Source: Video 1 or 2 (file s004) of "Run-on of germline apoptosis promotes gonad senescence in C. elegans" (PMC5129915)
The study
The authors examine how the gonad of C. elegans hermaphrodites changes with age, and test genetically whether germline apoptosis and other reproductive processes play a part in it.

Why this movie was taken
It is part of the description of the terminal oocyte, the un-ovulated oocyte closest to the spermatheca, in old worms. A live 9-day-old hermaphrodite, kept at 20°C on E. coli OP50, is filmed in transmitted light (DIC/Nomarski, greyscale, no fluorescent marker). The genotype is not stated for the video, presumably wild type. By the general methods, worms lie on agarose pads with levamisole as anaesthetic. Single panel, anterior to the left. The terminal oocyte is the large rounded cell near the centre; smaller unfertilized oocytes lie distal to it, on its right; the distal gonad arm is above. All these oocytes are within the somatic gonadal sheath. Frame interval, playback speed and scale are not given.

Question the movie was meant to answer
What do the terminal oocyte and its surroundings do over time in the gonad of a live, old hermaphrodite?

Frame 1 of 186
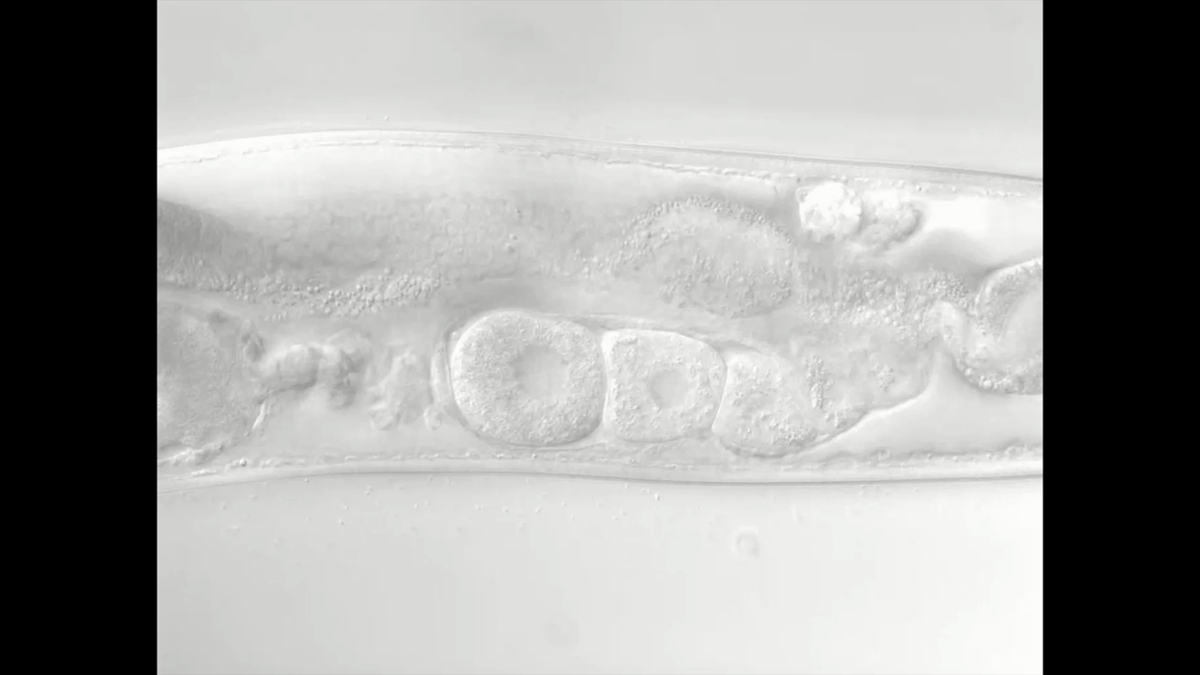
The posterior gonad arm of this old hermaphrodite still holds a short row of oocytes inside its somatic sheath, whose thin outline hugs the terminal oocyte and thickens into a cap at its spermathecal end. In young worms, MSP secreted by sperm triggers oocyte maturation. The nuclear envelope breaks down, the cell rounds up, and contractile sheath cells pull the spermathecal neck over it (PMC6473838). When self-sperm run out, some unfertilized oocytes still pass into the uterus, where they swell into tumours (PMC5998035), and ovulation slows with age (PMC3378273). By day 9 this worm has probably used its sperm, so the movie asks what a held-back terminal oocyte and its surroundings still do.

The terminal oocyte is large and round, packed with yolk and other granules around a clear central nuclear area. That area suggests the nucleus has not dispersed, although its blurred edge, less crisp than in the next oocyte, leaves its state open. The neighbour is smaller and boxy, pressed flat against it, and a third oocyte tapers into a shrunken stretch of gonad, so the supply of full-sized oocytes is probably poor, although small round germ nuclei are faintly visible in the distal arm. The ragged material on the spermathecal side is probably shrunken spermatheca, and wide clear spaces, probably body-cavity fluid, surround the arm, consistent with tissue atrophy. One frame cannot show whether the sheath still contracts.

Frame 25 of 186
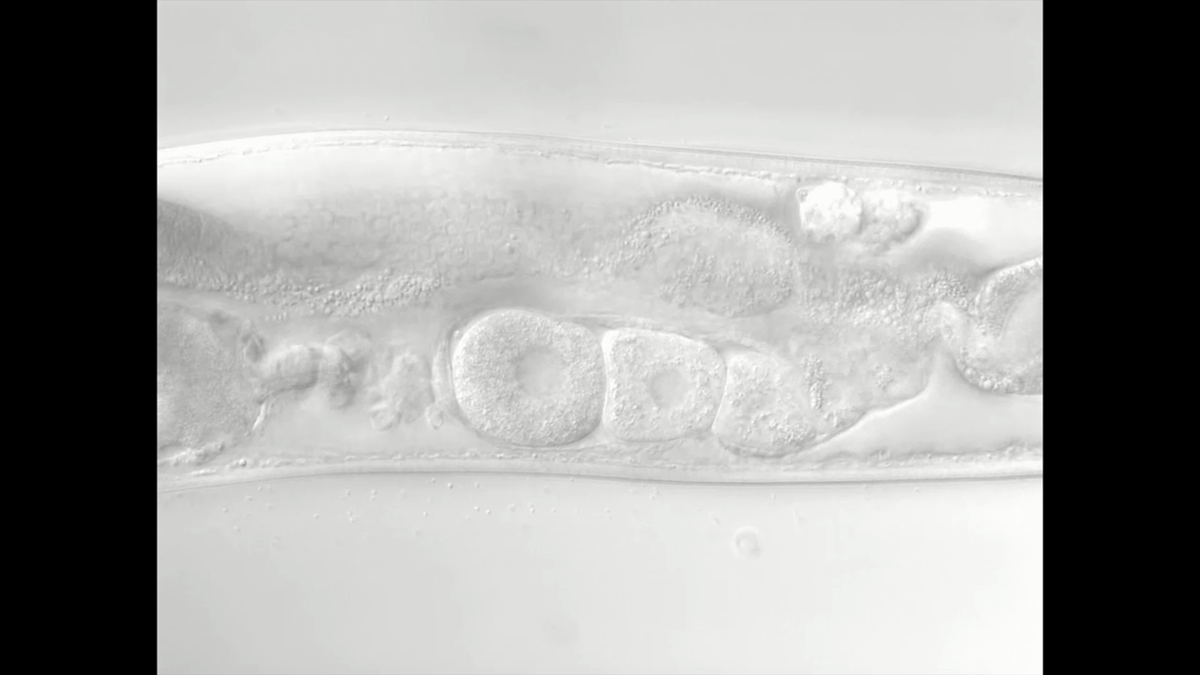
The terminal oocyte changes shape slightly inside its sheath but stays where it was, with no sign of ovulation. Its upper surface becomes more domed, with a shallow slope beside the next oocyte, and its spermathecal edge draws back very slightly from the sheath cap. The change builds gradually, and the neighbouring oocyte and body wall hardly move, so whole-worm movement is an unlikely cause. Weak sheath tension pressing on a soft cell could do this, as could contraction of the oocyte's own actomyosin cortex; the frames cannot separate the two. The sheath shows no clear squeeze-and-release cycle, though levamisole may affect its activity.

Granules in the terminal oocyte's cytoplasm are rearranged around the clear central area, which shifts a little toward the neighbour, suggesting that the contents are still mobile. That area persists with a blurred rim, so nuclear envelope breakdown cannot be called. The neighbour keeps its distinct nucleus and flat contact face, as expected for an oocyte still waiting in prophase.

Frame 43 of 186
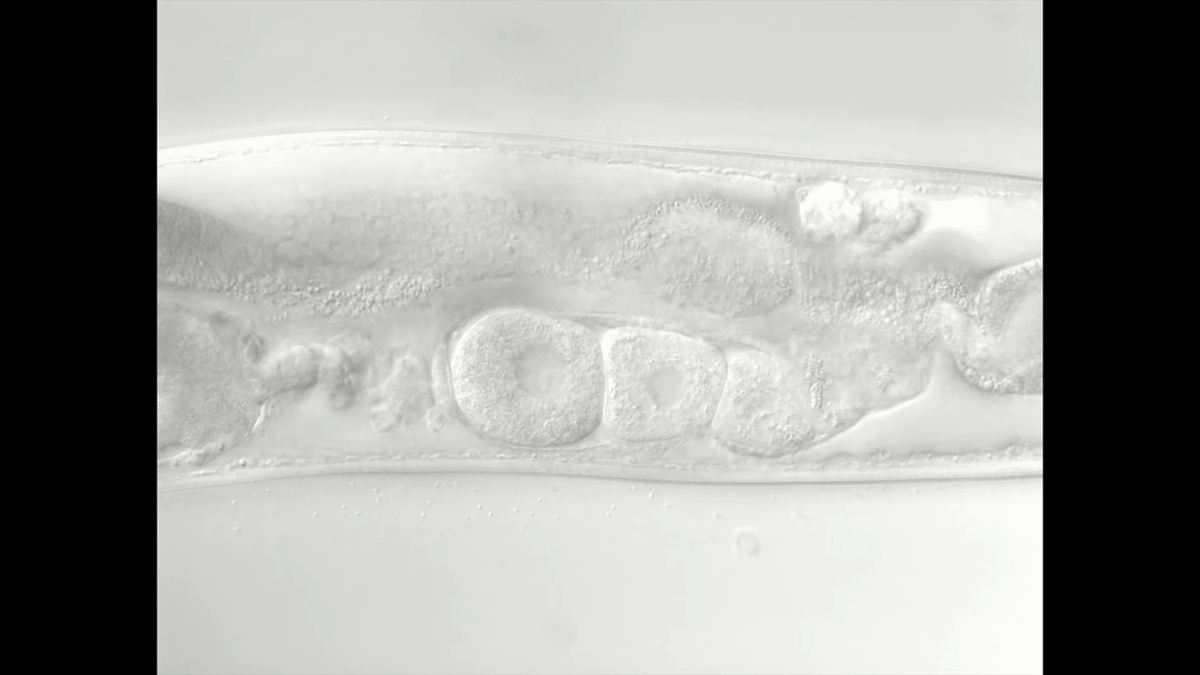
The younger end of the oocyte row now takes part in the motion: midway through the interval the neighbour and the third oocyte shift a little toward the terminal oocyte, then partly slide back. The neighbour's lower distal corner lifts, and its nucleus rides up and toward the terminal cell, looking more angular as the cytoplasm around it is displaced. The sheath encloses the whole row, so shortening of a distal stretch of it could push both cells, although the frames do not show what pulls.

The terminal oocyte does not advance toward the spermatheca, and part of its earlier shape change reverses. Its shoulder fills out, so the dome becomes broader and flatter, while its spermathecal edge moves slightly back toward the sheath cap. A maturing oocyte would be expected to keep rounding up, so this back-and-forth fits fluctuating tension better. Near the end the cap and the ragged material beyond it slip slightly along the oocyte, by only 1–2% of its width, too little to call a contraction.

Granules continue to shift around the clear central area, which persists with a blurred rim and now holds a faint rounded detail near its middle. That could be nuclear material, granules entering the area, or a structure revealed by a small focus change, so the state of the envelope remains open.

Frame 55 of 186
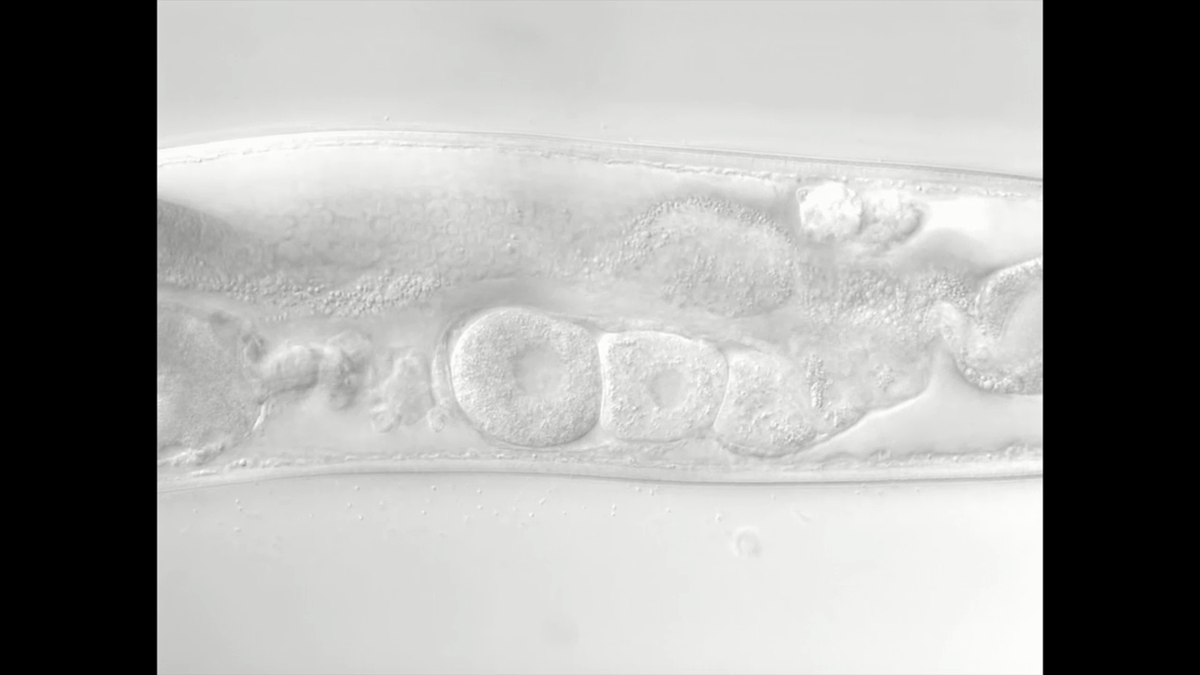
The terminal oocyte and its neighbour now change shape together, and still neither advances toward the spermatheca. Late in the interval the terminal oocyte's shoulder slopes down again, and their shared face shifts slightly toward the terminal cell. The neighbour becomes a little lower and longer, as a soft cell of nearly constant volume would if pressed from above. The sheath spans both cells, so mild tension in it could explain the paired change, although cortical contraction in the terminal oocyte, with the neighbour filling the space, remains possible. The return of the slope supports slow fluctuation over steady rounding, and the sheath cap barely moves.

The terminal oocyte's clear central area keeps its place, blurred rim and faint inner detail while granules around it keep rearranging. That persistence makes a brief granule intrusion less likely, but does not settle the state of the envelope. The neighbour's nucleus stays distinct and looks slightly rounder, so its earlier angular outline was probably temporary deformation or a focus effect.

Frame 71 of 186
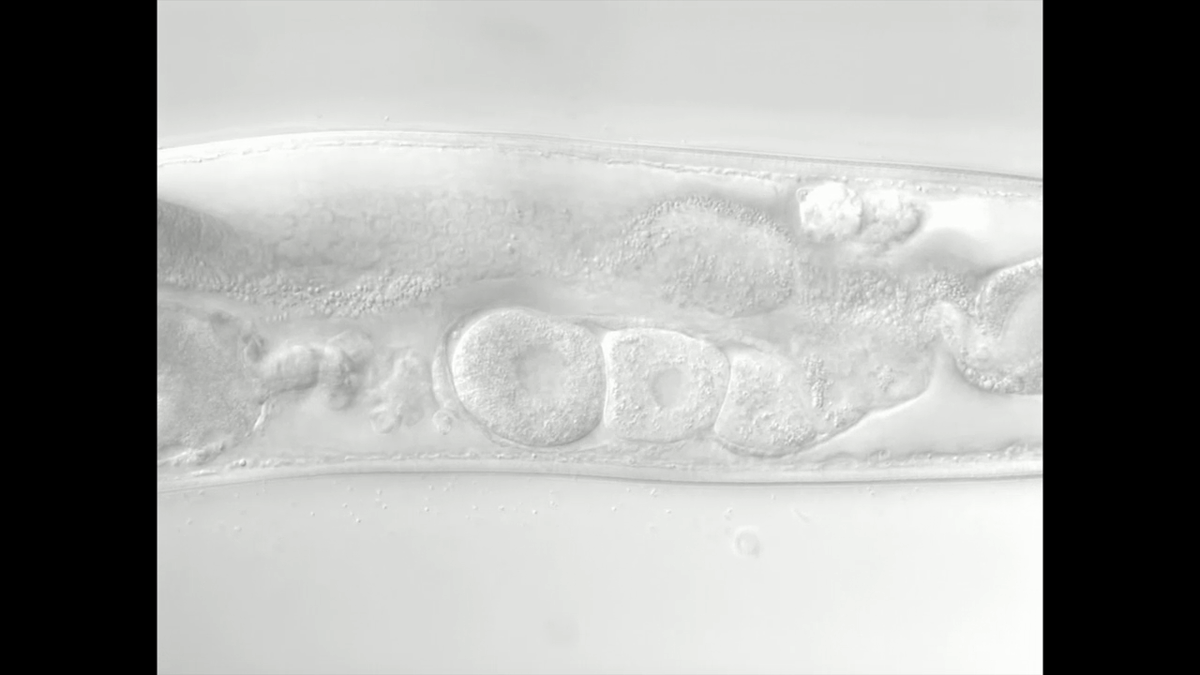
The terminal oocyte skews inside its sheath without moving toward the spermatheca, and this time the sheath's spermathecal end moves with it. For most of the interval the cell stays nearly round. In the last three or four frames its shoulder beside the neighbour flattens again, its lower distal side bulges, and the shared face is pushed toward the neighbour. At the same time the sheath cap slides down along the oocyte, and a small round body attached outside its lower end is drawn distally by about 4% of the oocyte's width, as the cell's lower spermathecal edge retreats.

The shoulder has now sloped three times, with at least one recovery, which favours repeated tension over steady rounding. Sheath cells of young worms carry mainly lengthwise actin and help pull the spermathecal neck over an oocyte (PMC6473838). Shortening of such cells would drag the cap toward the oocyte and press the contents distally, as seen here. Contraction of the oocyte's own cortex, dragging an attached sheath, remains possible. Because the shared face now moves opposite to last time, pressing on both cells together does not explain every episode.

The neighbour narrows slightly and its top becomes more domed, as a displaced soft cell would, and it keeps its distinct nucleus. The terminal oocyte's clear area keeps its blurred rim amid shifting granules, so nothing indicates that maturation has begun.

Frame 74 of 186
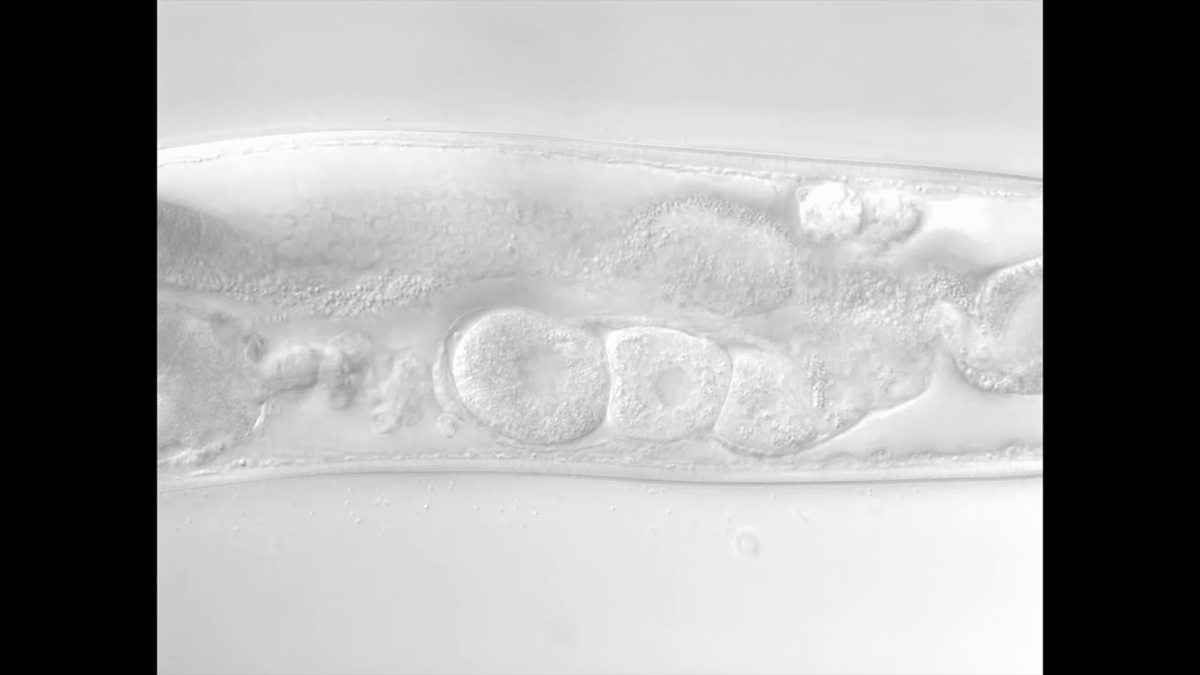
The terminal oocyte skews further within only three frames, in the fastest movement so far, and the sheath's spermathecal end is pulled along with it. The cap slides on down the oocyte and the small body outside its lower end travels distally by about another 3% of the oocyte's width. The sheath below the cell's lower spermathecal edge becomes creased. Farther distally, the neighbour's far face is displaced too, so the pull reaches along the row, while the body wall stays still and the ragged material shifts only slightly.

The shoulder slopes more steeply and the lower distal side pushes into the neighbour, bending their shared face and leaving the neighbour's upper corner projecting above the bulge. Its nucleus shifts away, as expected if the push is transmitted through soft cytoplasm. A lengthwise contraction of the sheath would explain both the moving cap and the displaced row, and is now the more likely cause. Pulling by the spermatheca would move the cap the other way. An oocyte cortex that drags an attached sheath is harder to exclude.

The contents move too. The terminal oocyte's clear area spreads toward the neighbour and its distal rim fades, while a smoother patch becomes visible beneath the shoulder. Cytoplasmic flow driven by the deformation could explain this, as could a slight change in optical slice, so nuclear envelope breakdown cannot be called.

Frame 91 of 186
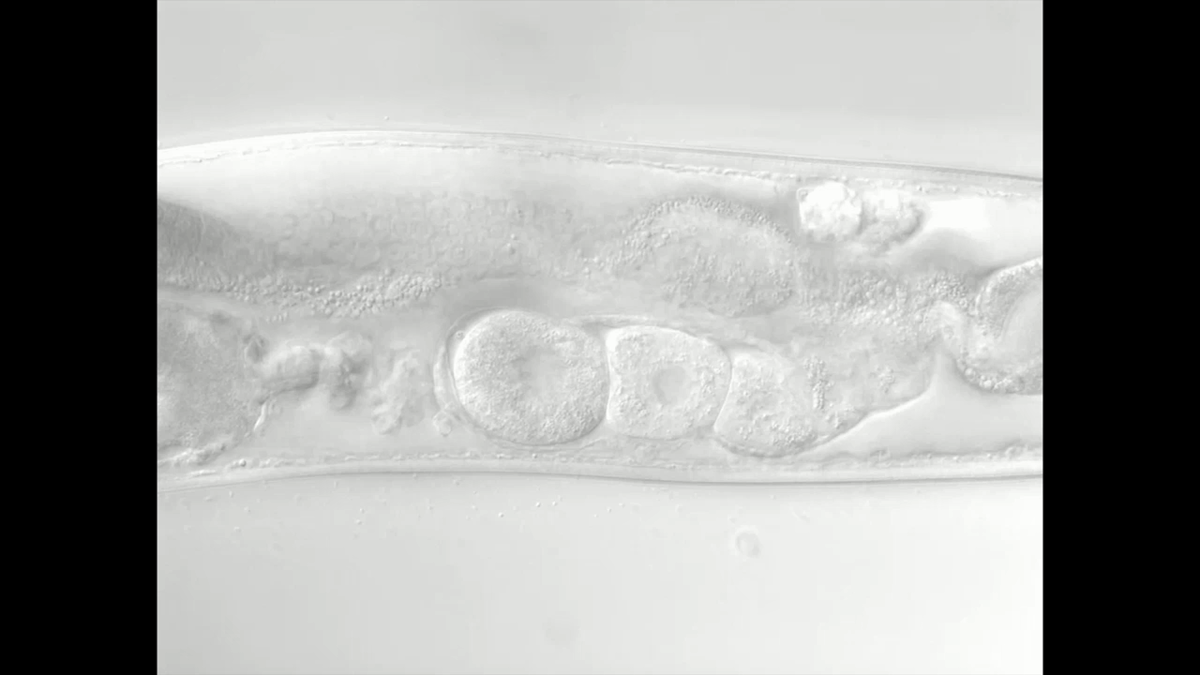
The sheath's spermathecal end releases, and the terminal oocyte relaxes partway without advancing toward the spermatheca. The pull runs on for two or three more frames. Then the small body outside the cap slides back by about half the distance it had been drawn, and the oocyte's lower spermathecal edge fills out after it. The return takes longer than the pull, as expected when a contraction ends and soft, crowded cells creep back. This quick pull and slower release looks like a sheath contraction, though a relaxing oocyte cortex could also let go of an attached sheath.

Recovery is incomplete. The shoulder stays sloped, the lower distal side still presses into the neighbour, and loose, creased sheath lies beneath the oocyte's lower edge. Above the shoulder and neighbour the sheath separates into finer strands that bridge the notch between the two cells, so it is not pressed into the notch itself. The shape that remains may reflect residual tension or slow relaxation.

The neighbour keeps its nucleus and moves back only a little. Granules keep shifting into and out of the terminal oocyte's clear area, so its contents remain mobile while the state of its envelope stays unresolved.

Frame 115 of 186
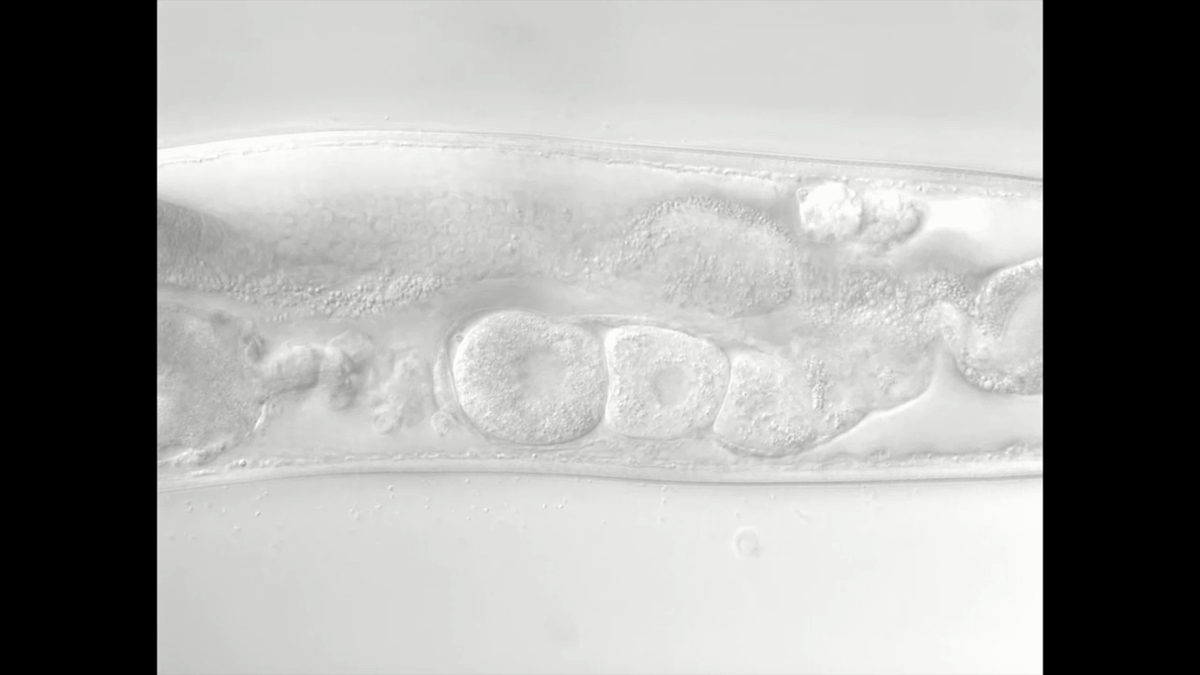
The terminal oocyte stays skewed and held back, with only a little more relaxation after the earlier pull and release. The small body outside the sheath cap creeps back slightly farther, then stops short of its starting place, and the cell's spermathecal edge is almost still. The shoulder stays sloped, and the distal side bows gently into the neighbour, whose upper corner reaches slightly into the notch between them. The sheath makes no new pull in this interval, so what remains is probably slow creep of soft, crowded cells, or a low standing tension.

Granules keep shifting in the terminal oocyte, and its clear area looks rounder and less patchy by the end. This weakens the case that the earlier fading meant envelope breakdown, though a slight focus shift may contribute.

In the distal arm, round germ nuclei in a honeycomb pattern remain in place as before. Germ cells therefore persist upstream, although few appear to be becoming full-sized oocytes here.

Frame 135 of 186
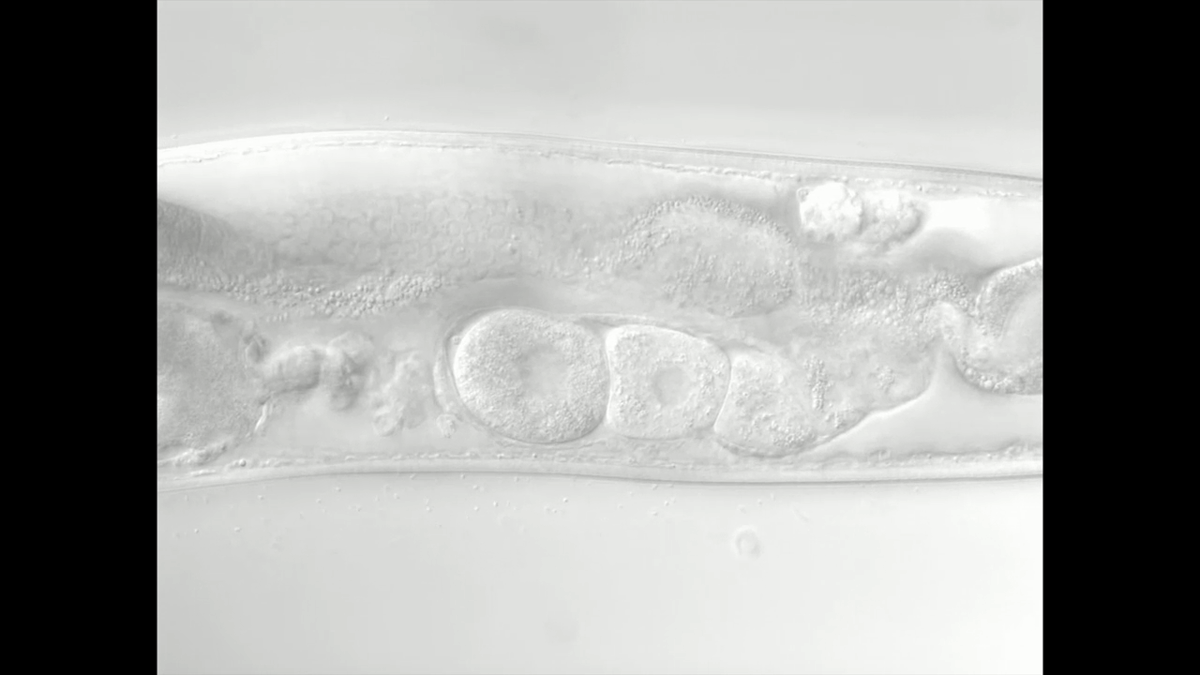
The sheath's spermathecal end is pulled again, and the terminal oocyte breaks its plateau and skews without advancing toward the spermatheca. For most of the interval little happens beyond a small slip of the cap and ragged material. In the last four or five frames the small body outside the cap travels distally by about 4% of the oocyte's width, nearly retracing the earlier pull, and the ragged material shifts the same way by a smaller amount. The sheath below creases as before.

The oocyte's lower spermathecal side retreats with the sheath corner, while its upper spermathecal side stays high and its shoulder slopes down to the notch. Structures outside the oocyte move as far as its own edge, so the cell is not simply shrinking away from a passive wrapping. A second bout of sheath shortening fits best, although the frames do not report which tissue contracts, and a pull by the oocyte's cortex through an attached sheath remains possible.

The contents are carried distally with the deformation and the clear area keeps a soft rim, so nuclear envelope breakdown still cannot be called. The neighbour keeps its place and its visible nucleus, moving less than in the earlier pull and giving no sign that it is next to mature.

